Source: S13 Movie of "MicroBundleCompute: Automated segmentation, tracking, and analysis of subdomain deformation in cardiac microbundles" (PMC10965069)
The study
The authors present open-source software that tracks natural image texture in movies of beating engineered heart tissue by optical flow and calculates displacement and strain, and test it on synthetic movies and three types of culture device.

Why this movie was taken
It is a software output for Example 6 of the "Type 3" device: a microbundle of human iPSC-derived cardiomyocytes and human mesenchymal stem cells in collagen, in a PDMS well with printed cage-like attachment structures on its sides. Label-free transmitted-light images (probably brightfield) are rotated so that the tissue's long axis is horizontal; black areas are padding. Five outlined squares are the subdomains analysed. The dot in each gives average Ecc, the Green-Lagrange strain along the horizontal (column) axis, relative to the first frame of that beat: blue positive (lengthening), red negative (shortening), white near zero. Frame and beat numbers are printed above. Type 3 movies were acquired at 30 Hz, 4-9 days after seeding; no clock or scale bar. Whether this sample was externally paced or stretched is not stated in the main text.

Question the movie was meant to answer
How does strain along the tissue's long axis vary between subdomains and over time during beating?

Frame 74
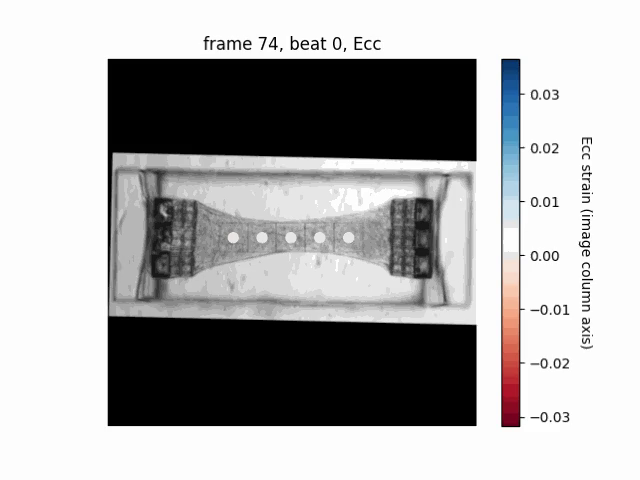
The tissue is a strip of human heart muscle made in the dish: iPSC-derived cardiomyocytes do the contracting, while mesenchymal stem cells and collagen form the matrix that carries force between them. It spans the well between two cage-like attachments, widest where it grips them and narrow at the waist. Those smoothly concave free edges suggest that, in the days since seeding, the cells compacted the gel and now hold it under resting tension; the fine lengthwise texture near the edges fits cells and fibres aligned along that pull.

In cardiomyocytes generally, an action potential opens L-type calcium channels, calcium released from the sarcoplasmic reticulum lets myosin pull on actin, and calcium reuptake then allows relaxation. In a strip held at both ends, regions that contract strongly can shorten only if the attachments give or weaker regions stretch. Following five subdomains along the axis tests how evenly the muscle shares that work.

At the start of beat 0, all five regions read close to zero strain. This is probably the relaxed state between contractions, but strain is measured relative to the beat's first frame, so zero marks the reference length and cannot show that the muscle is free of tension.

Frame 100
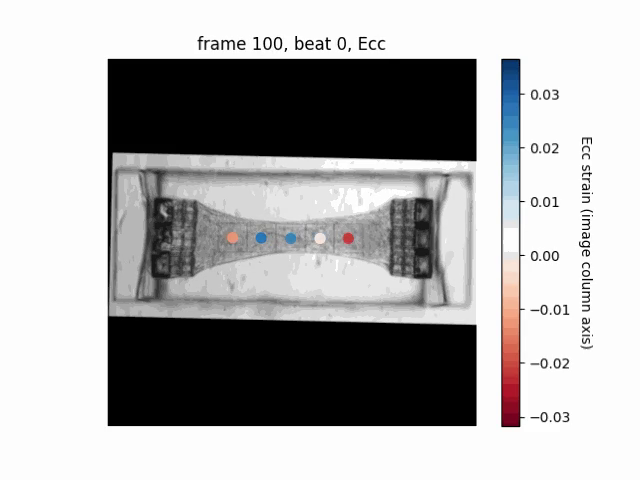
The muscle has fired, and its regions are now pulling against one another. All five stayed within a few thousandths of zero strain until frame 96, about 0.7 s, which supports reading the beat's start as rest. By frame 100, within roughly 0.13 s, both end regions had shortened, one by about 1% and the other by about 2%. The waist and the region between it and the weaker-shortening end lengthened by 2-3%, while the fourth region hardly changed.

This abrupt onset fits a near-synchronous calcium release. The attachments give only slightly, both moving inward by less than 0.1% of the tissue's free length, and the five regions together lengthen, so the wider tissue beside the cages has probably shortened too. Thicker ends hold more muscle in cross-section, and the same force puts more stress on the narrow waist. The unequal stretch either side of the waist suggests that cell density, maturity or activation timing also differs. Stretched cardiomyocytes may still be contracting, only losing the tug-of-war.

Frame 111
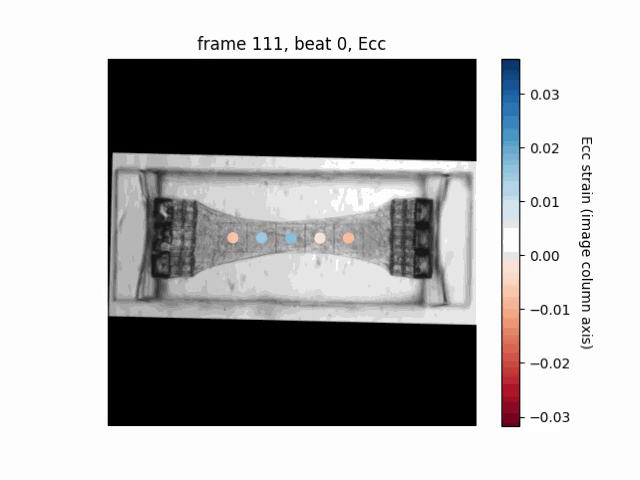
The beat has peaked and the muscle is relaxing. Contraction kept building until about frames 102-104, roughly 0.2 s after onset, when the stronger end had shortened by about 3%, the weaker end by nearly 2%, and the waist had stretched by about 3.4%. The waist also swings sideways by about 3% of its width, so the pull is probably uneven across the strip as well as along it. By frame 111 most of the strains have at least halved, probably because the sarcoplasmic reticulum pump and sodium-calcium exchanger are clearing calcium and crossbridges are detaching. As the ends let go, the stretched waist and its collagen can recoil and help pull them back to length.

The regions keep the sign of their strain, so the same ones win and lose throughout this beat, but their timing differs. The waist overtook its stretched neighbour only near the peak, and the stronger end has since lost about three-quarters of its shortening while the weaker end has lost about 60%. That supports local differences in activation or relaxation. The fourth region shortens only slightly, probably because its own pull nearly balances its neighbours'.

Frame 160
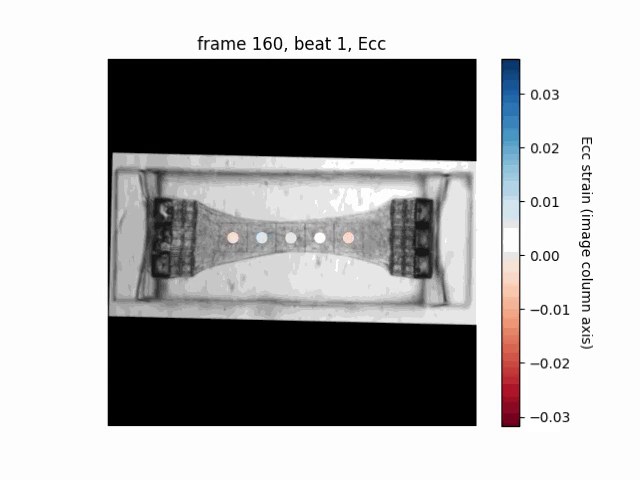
The tissue has finished relaxing, rested, and begun its second contraction. The first relaxation was not smooth: from about frame 113 to 119 (0.2 s) the ends hold near 0.4-0.5% shortening and the waist near 1% stretch, while the attachments stay pulled inward at a bit over a quarter of their peak displacement. The whole strip is therefore probably still generating force, perhaps because late calcium release or slow reuptake keeps some crossbridges attached; slow viscous recoil could contribute. By frame 123, about 0.65 s after the peak, all five regions were within a few thousandths of their starting length. This was before the reference was reset for beat 1, so the recovery is real and the stretched waist recoiled elastically. Relaxation took roughly three times as long as the rise, largely because of this hold.

The regions then stayed near zero strain until at least frame 152. By frame 160 both ends have started to shorten, by a few thousandths, and the region between the waist and the weaker end is lengthening, while the waist has barely stretched. Beat 0 also stretched that neighbour early, before the waist overtook it, so the unevenness is probably built into the tissue.

Onsets roughly 2 s apart give about 30 beats per minute, which could reflect spontaneous pacemaking by immature cardiomyocytes or external pacing.

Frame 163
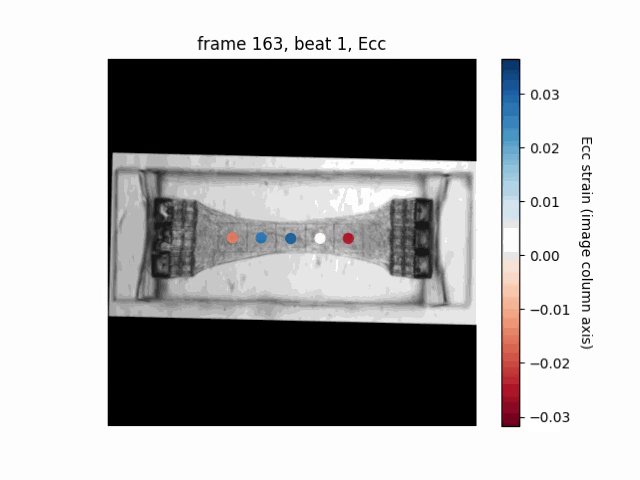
The second contraction is repeating the first beat's tug-of-war. In three frames, about 0.1 s at 30 Hz, the stronger end goes from about 0.4% to 2.5% shortening and the weaker end reaches about 1.5%. The waist is stretched to about 3%, its neighbour toward the weaker end to about 2.7%, and the fourth region stays near zero. The same ranking one beat later argues for fixed differences in muscle content, stiffness or activation rather than random beat-to-beat variation.

The neighbour again stretches first, but its lengthening slows with each frame while the waist keeps extending and overtakes it by frame 163. Perhaps the neighbour's cardiomyocytes activate slightly late, yielding at first and then resisting, or its collagen stiffens as it is pulled taut; strain alone cannot separate these. The attachments are drawn inward again, each by less than 0.1% of the tissue's free length, so the ends' shortening is largely taken up by stretch within the tissue. That probably limits how far the muscle moves the cages, though not necessarily the force it puts on them.

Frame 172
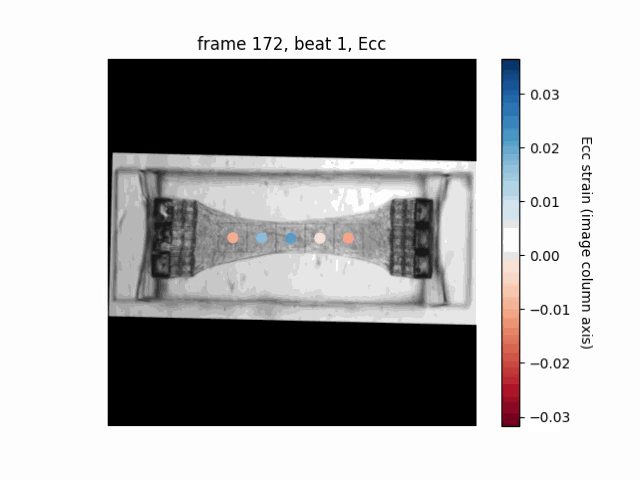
The second contraction peaks, then gives way to relaxation. Around frame 166 the stronger end has shortened by about 3%, the weaker end by nearly 2%, and the waist has stretched by about 3.6%, almost matching beat 0. That suggests similar calcium release and crossbridge recruitment on both beats. The peaks are about 2.1 s apart, consistent with the earlier rate estimate.

Decline begins by frame 168 and is soon steep, as expected if calcium is being cleared and crossbridges are detaching. By frame 172 the stronger end has again recovered fastest, losing about two-thirds of its shortening, against about half at the weaker end and 40% of the waist's stretch. The fourth region shifts slightly into shortening as the stronger end lets go, probably because its cardiomyocytes are still active while that opposing pull fades; the change is only a few thousandths.

The five regions together remain lengthened, so the tissue beside the cages is probably still shortened.

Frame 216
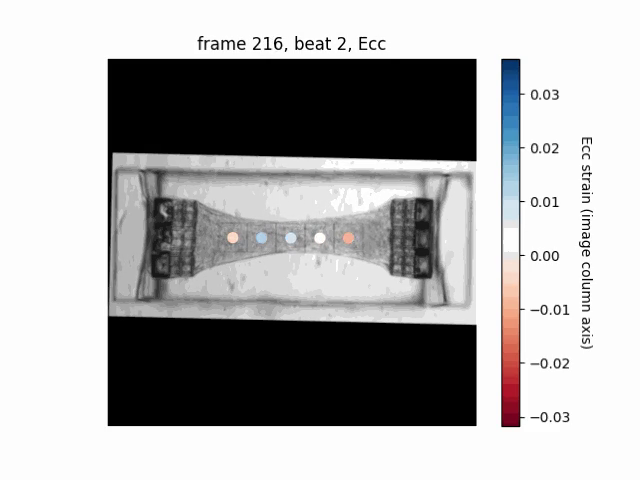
The tissue has relaxed, rested for about a second and fired a third time, slightly early. By frame 179, about 0.4 s after the peak, all five regions were back within a few thousandths of their starting length. This relaxation fell smoothly, without the hold that prolonged the first, so it took only about twice the rise time; how quickly the muscle sheds its last force evidently varies from beat to beat.

The regions then stayed near zero until at least frame 209. By frame 216 the stronger end has shortened by about 0.9% and the weaker end by about 0.4%, while the neighbour has stretched by about 1.2%, ahead of the waist at roughly 0.9%. The neighbour has led in all three beats, which strengthens the case for a fixed local difference in activation or stiffness.

This stage comes about 55 frames (1.8 s) after its counterpart in beat 1, against 2.1 s between the first two peaks. Such uneven timing favours spontaneous pacemaking over steady external pacing, though two intervals cannot settle it.

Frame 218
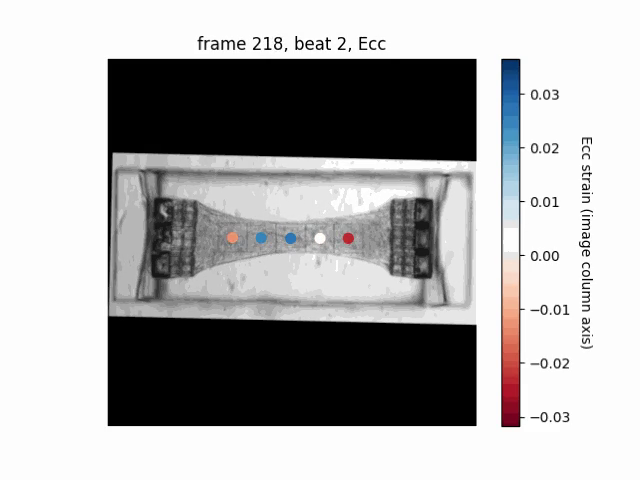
The third contraction is in its fastest phase, with the cardiomyocytes in the end regions still gaining force and drawing out the middle. In two frames, about 0.07 s, the stronger end goes from about 0.9% to 2.3% shortening, while the weaker end goes from about 0.4% to 1.3%, so both ends gain strongly and nearly together. The fourth region stays near zero, so it probably passes tension along almost isometrically, its own pull matching the load.

The waist keeps stretching, from under 1% to about 2.7%, while its neighbour gains about 1% in the first frame and only about 0.3% in the second, so the waist overtakes it. That handover now recurs in all three beats, at a similar stretch of 2-2.5% in the neighbour in beats 1 and 2. The repetition favours a built-in property, but late-rising active force and collagen stiffening both still fit. The slightly early start has not changed the order, so the pattern tolerates modest variation in beat interval.

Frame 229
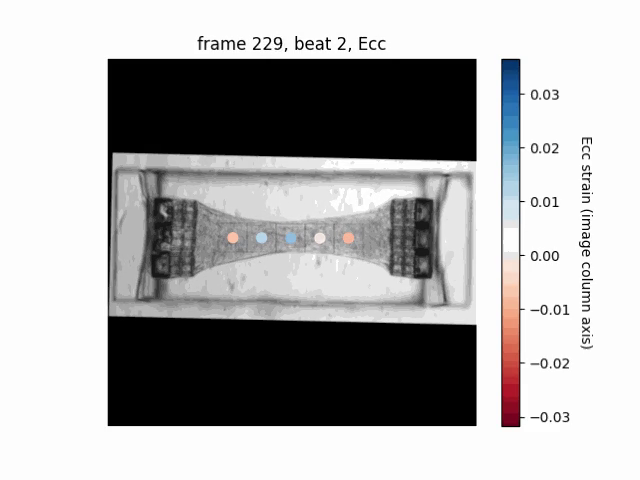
The third contraction peaks and the muscle goes into relaxation. Around frames 220-222 the stronger end has shortened by about 3%, the weaker end by about 2%, and the waist has stretched by about 3.5%, much as in the first two beats. This peak follows the last by about 1.8 s, against 2.1 s before, so the shorter rest did not visibly weaken the beat. The sarcoplasmic reticulum had probably reloaded enough calcium.

The stronger end starts to ease at frame 223, only a frame before the weaker end, so the two let go almost together at this frame rate. All but the fourth region then relax steeply, and by frame 229 the stronger end has lost about 70% of its shortening, the weaker end about 60%. The fourth region again tips a few thousandths into shortening as the stronger end lets go, which supports residual activity against a fading pull, though stored elastic tension could do the same. The five regions' net lengthening falls by over a third, so the unmeasured tissue beside the cages is probably relaxing too.

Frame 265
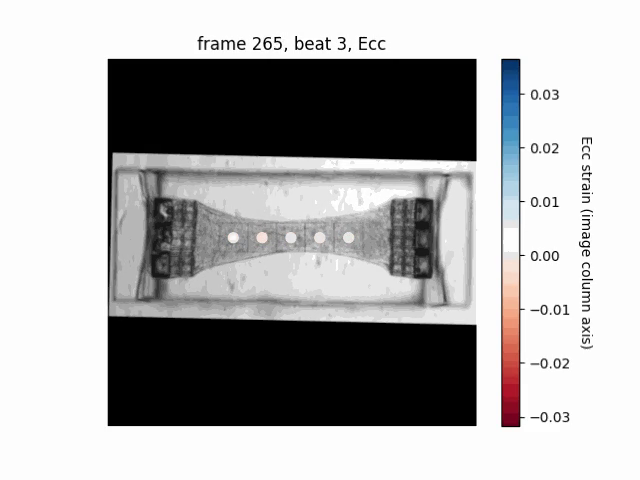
The muscle has finished its third relaxation and is resting between beats. By frame 235, about 0.5 s after the peak, all five regions are within a few thousandths of their starting length, with both ends still marginally short; by frame 241 even that has gone. This matches the relaxation after the second beat, again without the late hold that prolonged the first, so calcium clearance and crossbridge detachment probably ran similarly in these two beats. Recovery came before the reference was reset for beat 3, so the waist again recoiled without measurable lasting stretch.

The tissue then stays quiet through frame 265, about a second of rest. The waist's neighbour reads a few thousandths short from frame 259, as it also did late in the previous two rests. That is probably the last slow recoil past a reference taken while the region was still very slightly stretched, because it does not grow into a contraction. Only about 1.6 s have passed since the comparable early stage of the third beat, so this silence does not yet distinguish regular from irregular pacemaking.

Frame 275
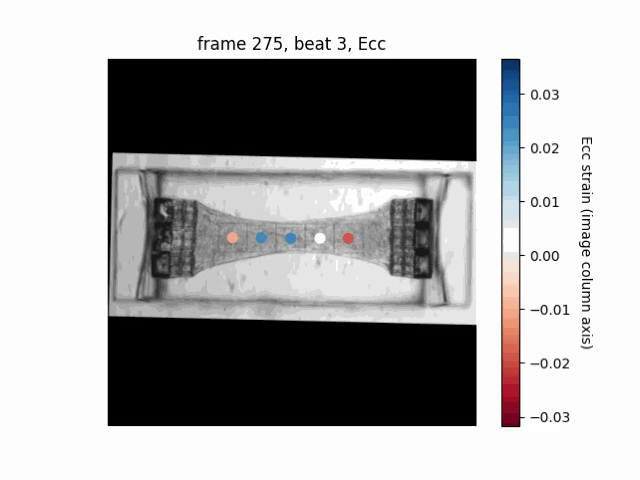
The muscle has fired a fourth time. All regions stay near rest until frame 272. By frame 273, within about 33 ms, both ends have shortened by around half a percent and the neighbour has begun to stretch, while the waist has hardly moved. Excitation therefore probably reaches both ends too nearly together for 30 Hz imaging to show which fires first.

Two frames later the stronger end has shortened by about 2% and the weaker end by about 1%. The waist has caught up with its neighbour at roughly 2.5% stretch, and the fourth region stays near zero. The neighbour has now led in all four beats, which favours a fixed local property over chance.

The neighbour's slight shortening during rest stayed flat until this onset and then reversed, which fits slow recoil or a small reference offset and not early activity.

This beat follows the last by about 1.9 s, after intervals near 2.1 and 1.8 s. That still leans toward spontaneous pacemaking, without proving it.

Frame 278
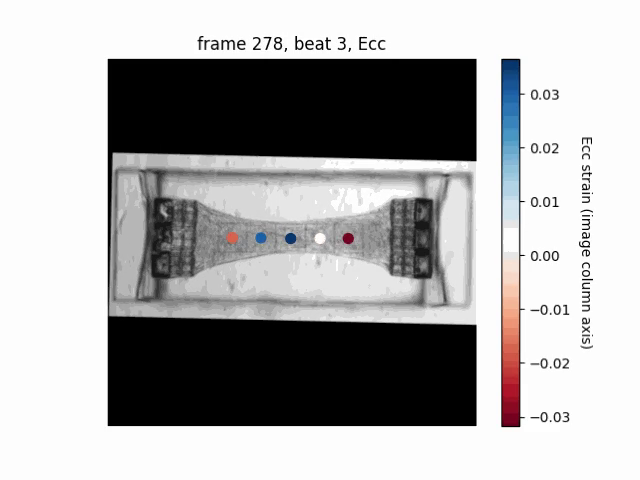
The fourth contraction is nearing its peak, and the tug-of-war is settling toward balance. Over these three frames (0.1 s) the stronger end goes from about 2% to 3% shortening and the weaker end from about 1% to 1.7%. The waist stretches from about 2.5% to 3.5%, but the regions' gains shrink as the frames pass. Shortening probably slows because the pull of the ends now meets rising resistance from stretched collagen, from cardiomyocytes in the middle and from the attachments, which are being drawn slightly inward, while calcium release tapers and crossbridge recruitment levels off.

The waist pulls ahead of its neighbour in the first frame, and the neighbour gains only about 0.6% overall, so the handover recurs in all four beats. The fourth region stays near zero, its own pull still matching the load.

These strains match earlier peaks, so the variable intervals have not visibly altered contractile strength. The five regions together remain lengthened, again implying shortening in the unmeasured tissue beside the cages.

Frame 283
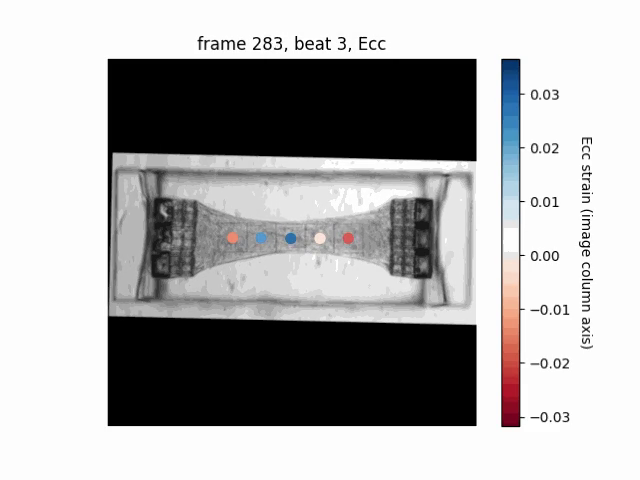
The fourth contraction has peaked and is giving way to relaxation. For about 0.07 s, to frame 280, the end regions hold near 3% and 1.8% shortening and the waist near 3.6% stretch, probably because crossbridge detachment is only just matching attachment. The stronger end then eases first, at frame 281, while the waist and weaker end still hold. All but the fourth region then relax steeply, as expected once calcium falls, and by frame 283 the stronger end has lost about 40% of its shortening, the weaker end and waist about a quarter.

The fourth region drifts a few thousandths into shortening from frame 280, before its strong neighbour visibly lets go. That slightly weakens my reading that a fading pull releases it; its own cardiomyocytes may simply reach peak force late.

This peak follows the last by about 1.9 s, after intervals of 2.1 and 1.8 s, so the rhythm varies only modestly and pacemaking remains unsettled.

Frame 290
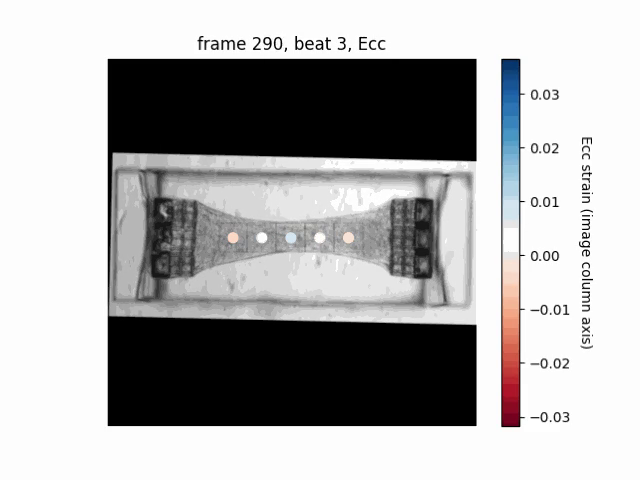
The fourth relaxation is nearly complete, about 0.35 s after the peak, in line with the second and third beats and without the late hold seen after the first. The stronger end halves its shortening from about 1.8% to 0.9% in the first 0.1 s, nearly matching the weaker end by frame 286, then recovers more slowly. By frame 290 both are within about half a percent of rest, the weaker end marginally shorter. The region that contracts most thus relaxes fastest, perhaps because it clears calcium faster or is drawn back by a larger tension.

The waist and its neighbour recoil together, but the neighbour is near zero while the waist keeps about 0.8% stretch. The five regions' net lengthening has mostly gone, so the tissue beside the cages has probably relaxed too.

The fourth region stays slightly short until about frame 287, then returns. I earlier allowed that stored elastic tension could shorten it, but with the waist still stretched and the attachments still pulled partly inward at frame 286, tension along the strip was probably above rest, which favours the region's own lingering contraction.

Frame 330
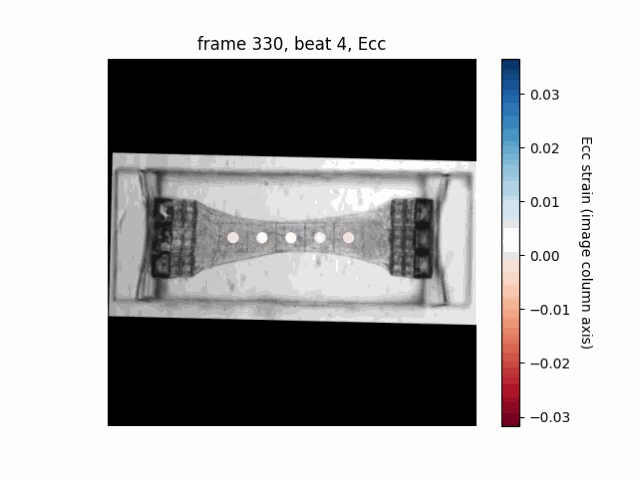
The tissue has completed its fourth relaxation, rested, and may just be starting a fifth contraction. By frame 295, about 0.5 s after the peak, the waist has lost its remaining stretch and all five regions are within a few thousandths of their starting length. They got there before the reference was reset for beat 4, so the stretched middle has again recoiled elastically. Four cycles have now left no measurable lasting stretch.

The regions stay near zero for roughly 0.9 s, through frame 323, as expected if diastolic calcium is low and few crossbridges are attached. At frame 330 both ends read slightly short together, by only a few thousandths, while the middle three show no clear stretch. A change this small could be noise. However, it comes about 1.9 s after the comparable onset of beat 3 and involves the same two regions, so early calcium-triggered shortening is more likely. If so, the rhythm remains within its earlier range of 1.8-2.1 s.

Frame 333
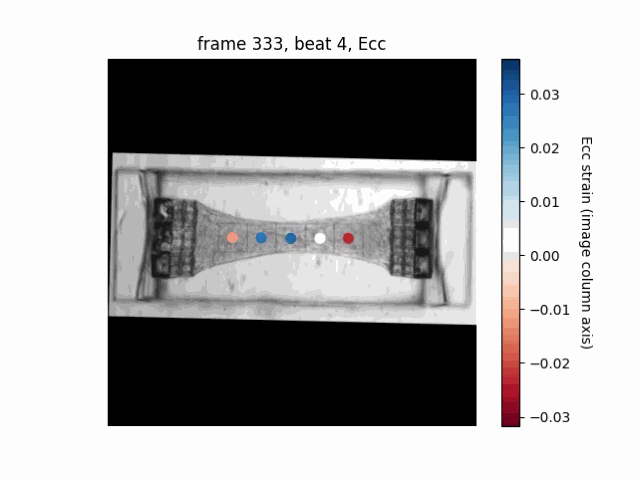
The muscle has fired its fifth contraction, which confirms that the faint paired shortening at frame 330 was its onset. Over three frames (0.1 s) the stronger end shortens from a few thousandths to about 2.3% and the weaker end to about 1.2%, as expected while calcium release is recruiting crossbridges. The fourth region stays near zero.

By frame 331 the waist and its neighbour together read nearly 3% stretch, while the measured ends have shortened by only about 1.3% in total. The attachments are already moving inward, but only slightly, and inward movement would shorten the strip, not stretch its middle. The unmeasured tissue beside the cages has therefore probably been shortening from the outset, so the contraction is not confined to the tracked ends.

The neighbour leads at first, the waist draws level a frame later at about 2%, then passes it, near 2.9% against 2.7%. This handover has now occurred in all five beats, so a built-in difference is likely. The beat comes about 1.9 s after the last, too regular to settle whether pacing is spontaneous.

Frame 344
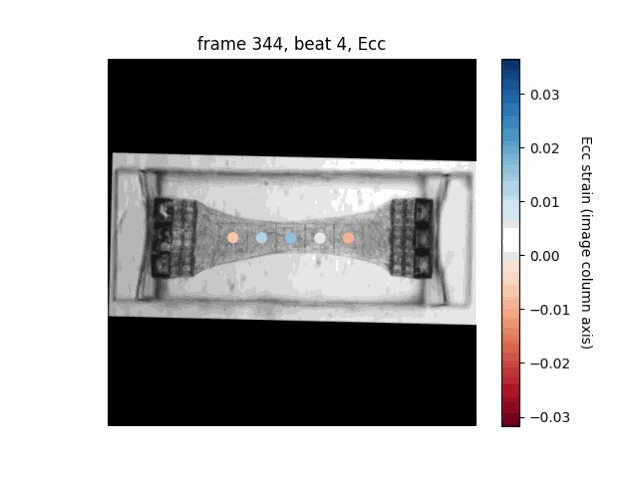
The fifth contraction peaks and gives way to relaxation. From frame 335 to 337 the stronger end holds near 3% shortening and the waist near 3.6% stretch, while the weaker end creeps up to about 1.8%. The stronger end again eases first, by frame 338. All but the fourth region then relax steeply, and by frame 344 the stronger end has lost about 70% of its shortening, as expected if calcium is being cleared and crossbridges are detaching.

The waist and its neighbour each give back about 2%, slightly more in total than the measured ends regain, so the tissue beside the cages is probably re-lengthening too.

The fourth region eases from marginally stretched to near zero but, unlike in the earlier beats, does not read short. Lingering contraction there is therefore not a constant feature of this tissue, and a shift of a few thousandths is close to what the strain scale can resolve.

This peak follows the last by about 1.9 s, keeping the rate near 31 beats per minute without visible loss of strength.

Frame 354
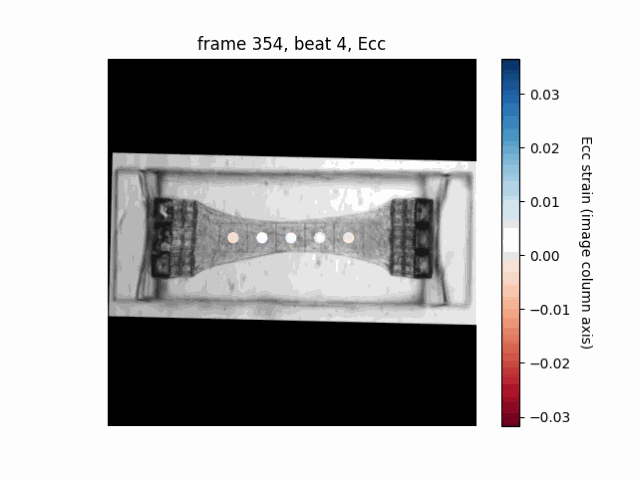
The fifth relaxation pauses before it finishes. In the first 0.07 s the stronger end drops from about 0.9% to 0.6% shortening and meets the weaker end, which hardly changes. From about frame 345 to 350 (0.2 s) the whole strip then nearly stands still: both ends stay a little over 0.5% short, the waist near 1.2% stretch, and the attachments are held inward at about a quarter of their peak displacement. The first beat showed the same hold and the three between did not, so the muscle probably sometimes keeps a small force late in the beat, through residual or late-released calcium keeping crossbridges attached. The movie does not report calcium, and nothing in the size of the beats marks these two out.

Both ends then ease to within about 0.3% of rest by frame 354, the weaker end marginally shorter. The neighbour again recoils fully before the waist: by frame 351 it is near zero, while the waist keeps about 0.8% stretch, lost by frame 354. The ends and middle now nearly cancel, so the tissue beside the cages is probably near rest too.

